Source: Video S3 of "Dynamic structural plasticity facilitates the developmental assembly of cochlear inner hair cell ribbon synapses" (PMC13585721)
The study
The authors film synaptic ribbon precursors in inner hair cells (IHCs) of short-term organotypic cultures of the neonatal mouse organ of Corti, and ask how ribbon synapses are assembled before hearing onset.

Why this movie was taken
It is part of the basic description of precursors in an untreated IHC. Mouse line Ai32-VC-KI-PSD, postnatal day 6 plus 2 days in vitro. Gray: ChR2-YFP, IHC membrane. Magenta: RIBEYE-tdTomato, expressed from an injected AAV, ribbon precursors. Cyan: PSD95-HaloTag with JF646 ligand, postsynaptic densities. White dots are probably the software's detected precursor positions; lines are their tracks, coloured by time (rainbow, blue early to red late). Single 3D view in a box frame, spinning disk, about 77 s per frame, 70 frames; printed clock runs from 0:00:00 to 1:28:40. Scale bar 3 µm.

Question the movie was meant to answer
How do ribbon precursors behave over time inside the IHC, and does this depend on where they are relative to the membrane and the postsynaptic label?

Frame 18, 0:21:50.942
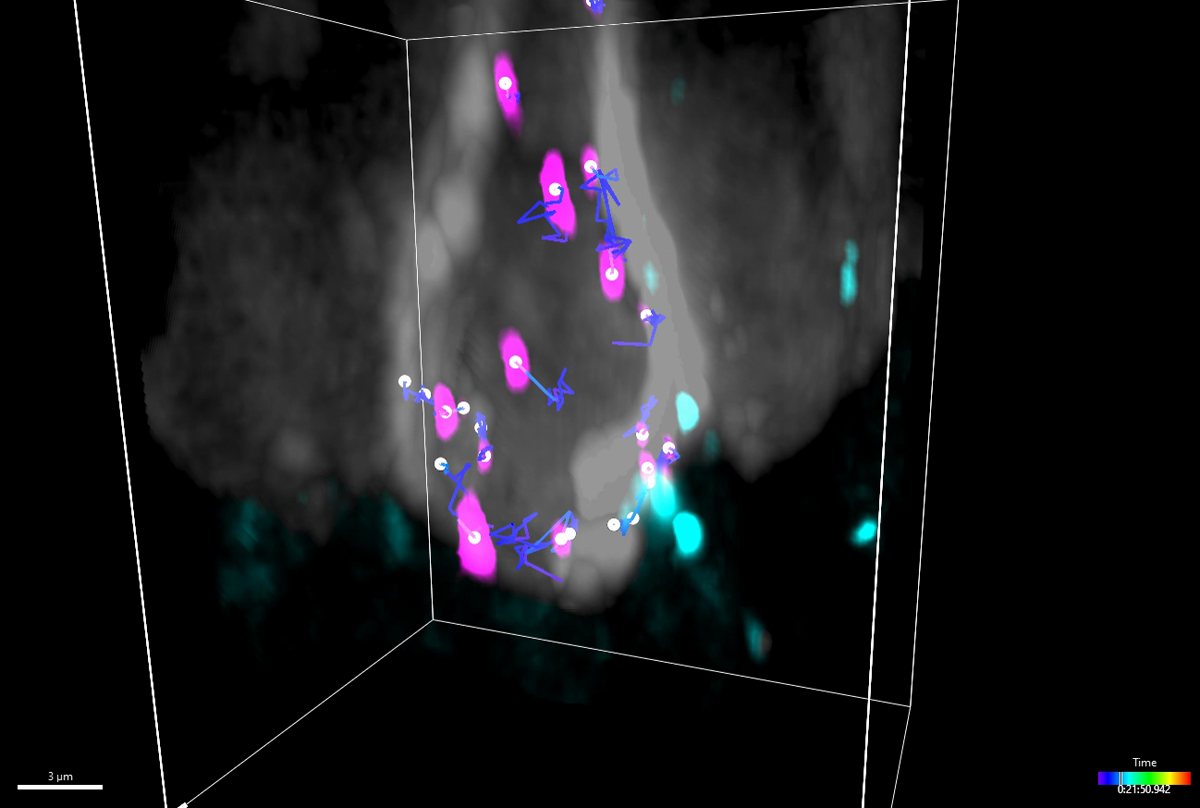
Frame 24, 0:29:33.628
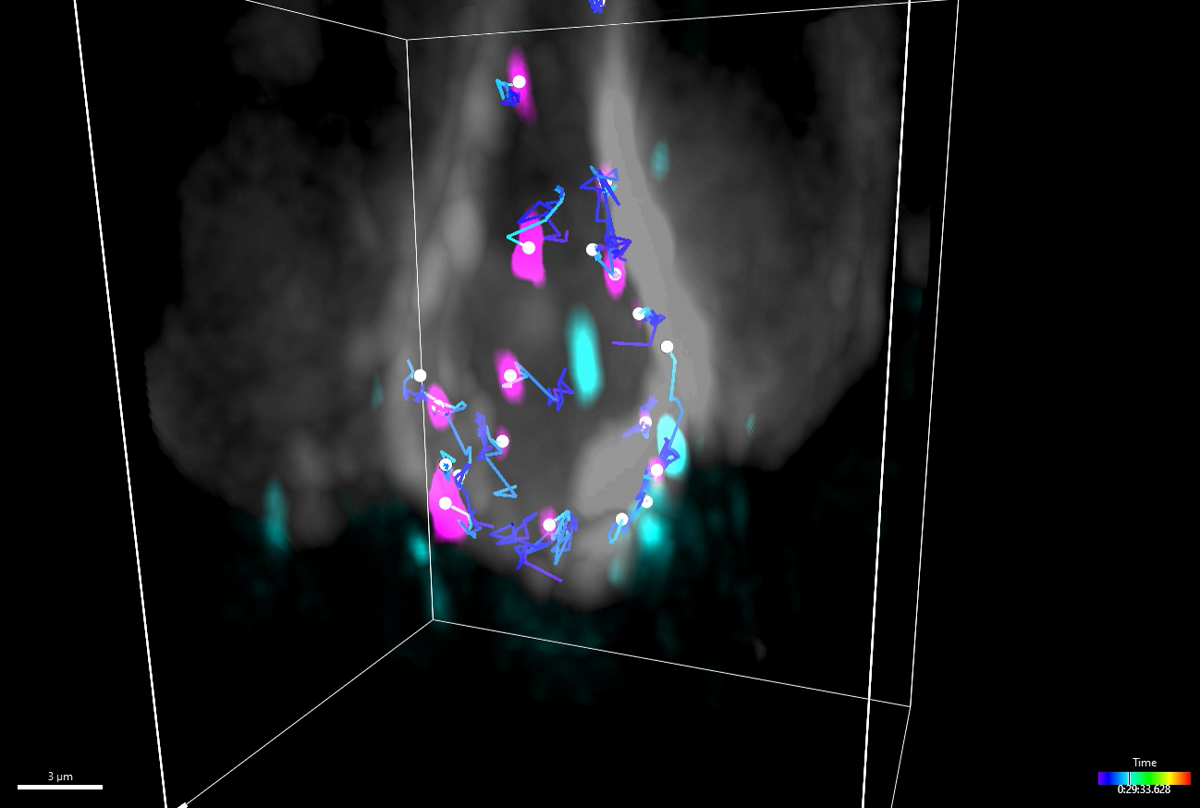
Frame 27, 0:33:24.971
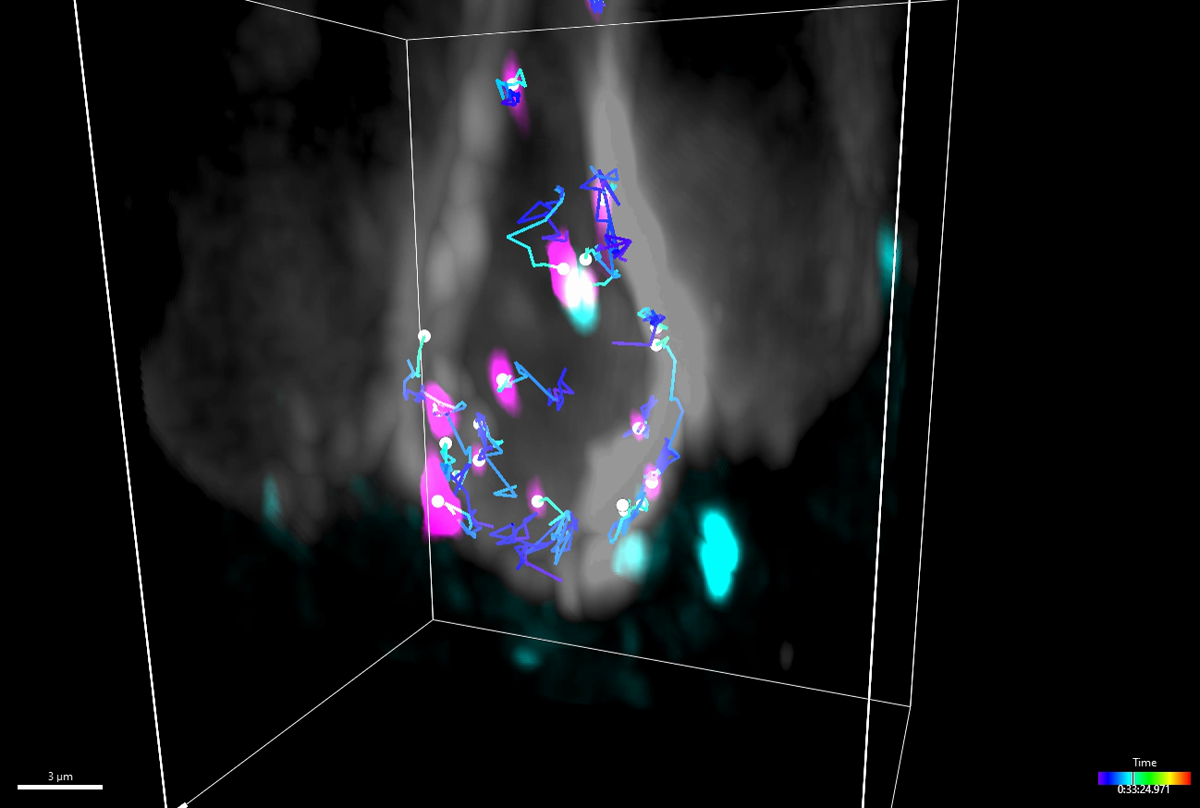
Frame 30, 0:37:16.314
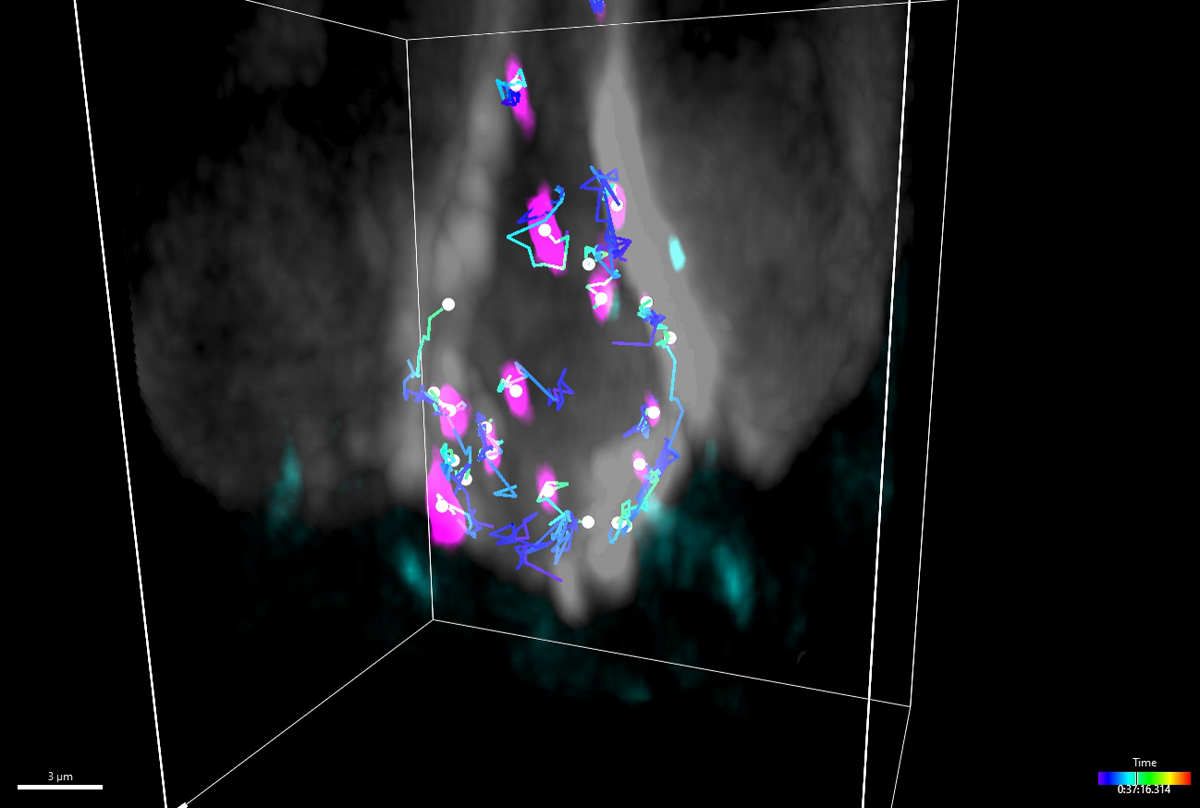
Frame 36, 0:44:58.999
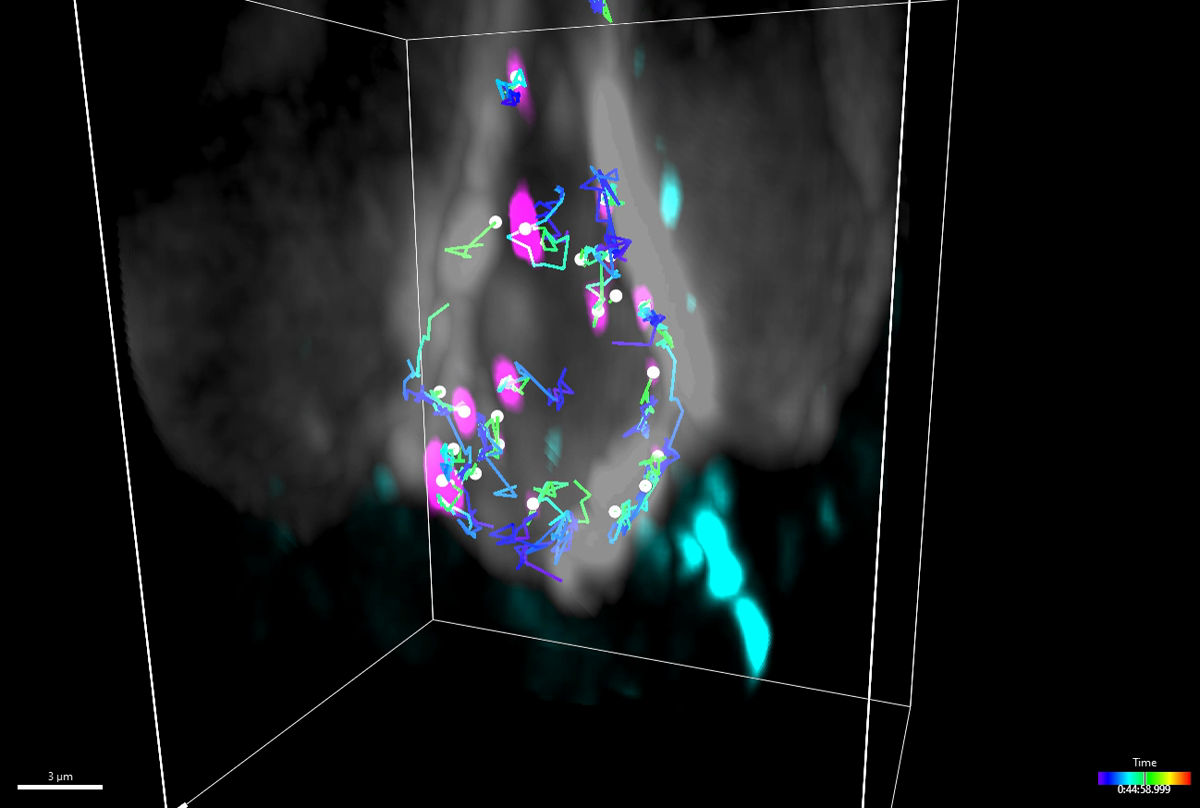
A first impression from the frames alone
A retained, dim membrane precursor brightens after a small precursor travels up the wall and stays beside it. Seen: a small tracked position leaves the basal PSD95 cluster at about frames 18-20, climbs over 3 µm along the wall, and by frame 26 lies within about 1 µm of the dim membrane precursor. A second position stays close through about frame 34. RIBEYE at the dim site, barely visible before, becomes clear from frames 35-36 and remains clear for most of the rest of the movie. The earlier notes described the climb and the brightening but did not link them. Inference: a held membrane site may grow by receiving small precursors along the cortex, so retention would come before ribbon growth. Movement in depth or a wrong track link could give the same picture, because RIBEYE is faint during the climb.

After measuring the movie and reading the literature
Wall spot brightens, but the delivery is unproven
In one hair cell, a faint ribbon-protein spot on the wall roughly doubled in displayed brightness at about 43 minutes, but the small particle said to have fed it was probably a tracking mix-up and lost too little signal to account for the gain.

The tests that would settle this claim, raw 3D intensity, depth and photoconversion across cells, cannot be run on rendered movies, and the one feasible test came out against it. There is one event in one cell.

A dim RIBEYE spot sits on the wall of this inner hair cell. The first reader saw a tracked dot climb to it from the basal PSD95 cluster, saw it brighten afterwards, and proposed that a retained site grows by receiving small precursors along the cortex.

The brightening is seen. Its median peak in Video 2, another render of the same recording, goes from 51 to 104 at frame 35 without a change in total magenta or in wall gray. The main movie exaggerates this to 12-fold because it hides weak signal. But the spot was visible before, flashed up at frames 19-21 before the dot arrived, and is below 15 in 6 of 31 measurable later frames. Such rises are common: 3 of 9 other boxes in the cell show 2-fold or more.

The delivery is weak. Most of the climb is two single-frame jumps of 1.43 and 1.48 µm, just under the 1.5 µm tracking limit; only 2.6% of 573 links in the movie are that long. The dot has no RIBEYE under it in the main movie in frames 22-34. In Video 2 it lies on a wall smear that was there before the dot left the cluster and is there again at frames 40-48. I infer a track switch. The site gains 43-54k display units while the smear loses 7-8k.

Evidence the other way: the second dot ends at frame 34, one frame before the step, the smear is then at its weakest, and the integrated step (63k) exceeds earlier changes (38k). Display sums are noisy even in author-labelled fusions, so the budget is only a coarse test. The gain's source stays unknown: a bright neighbour comes within 1.6 µm, and the mid-wall precursor dims by a similar amount but stays separate.

The source paper already says that small precursors are regularly exchanged with membrane-resident and not yet synaptic precursors, with fluctuating volume. Earlier mouse and fish work reports fusion too. Supplement Figs S3 and S4 do not single out this site; the main figures could not be opened, and Fig 3B may plot this merge.

I read it as an ordinary brightening joined to an unreliable track. Only the order "retained first, fed later" would be new, and it is not shown.

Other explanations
1. True delivery and fusion of the small wall precursor, about 15%. For: second dot ends at 34, step at 35; smear dims then. Against: near-limit jumps, smear present without the track before and after, loss far below gain, about nine frames between arrival and brightening. Mechanism untested.
2. Display or depth effect as the whole cause, about 20%. For: main movie makes a 2-fold change look 12-fold; the site flickers, fades in 6 of 31 later frames, and other boxes change as much. Against: present in both renders, no global change, wall gray constant.
3. Donation by another neighbour (counted inside the best explanation, not separately). For: a bright precursor is about 1.6 µm away in frames 32-34 with bridging magenta in Video 2; the mid-wall precursor falls from 79k to 33-40k in the same frames. Against: the mid-wall spot stays separate, and the bright one shows no net loss (286k to 303-308k, clipped).
4. Bleach-correction gain alone, under 5%: whole-cell magenta 218 to 213 at the step.

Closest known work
Nearest: PMC13585721 (source, opened): fusion, fission and exchange of small precursors between membrane-resident and not yet synaptic precursors. Left as new: only the order "retained non-synaptic site first, cortical delivery second", which this event does not establish.
PMC11042220 (Voorn 2024 preprint, opened): mouse IHC precursors fuse and split, depending on microtubules; it says real mixing and transient contact cannot be told apart, and suggests actin for local redistribution. No held dim wall site.
PMC12286606 (Hussain 2025, opened in passages): zebrafish precursors are often stationary, others move, and they fuse on microtubules.
PMC5547071 (Graydon 2017, opened in passages): small Ribeye puncta rarely seem to merge with larger ribbons; exchange is mostly through a diffuse pool over hours.

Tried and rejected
Global gain or bleach correction as cause: rejected. Loss of membrane masking: rejected, wall gray unchanged. Smear loss equals site gain: failed. Step at 35 as unique: not upheld, by peak value frame 20 rises more, and 3 of 9 other boxes rise 2-fold or more. Positive control for the budget on labelled fusions: only weakly passed; Video 5 sums run 2.4-4.2 M before and 2.9-5.3 M after, so only a large mismatch counts. Main figures: could not be opened.

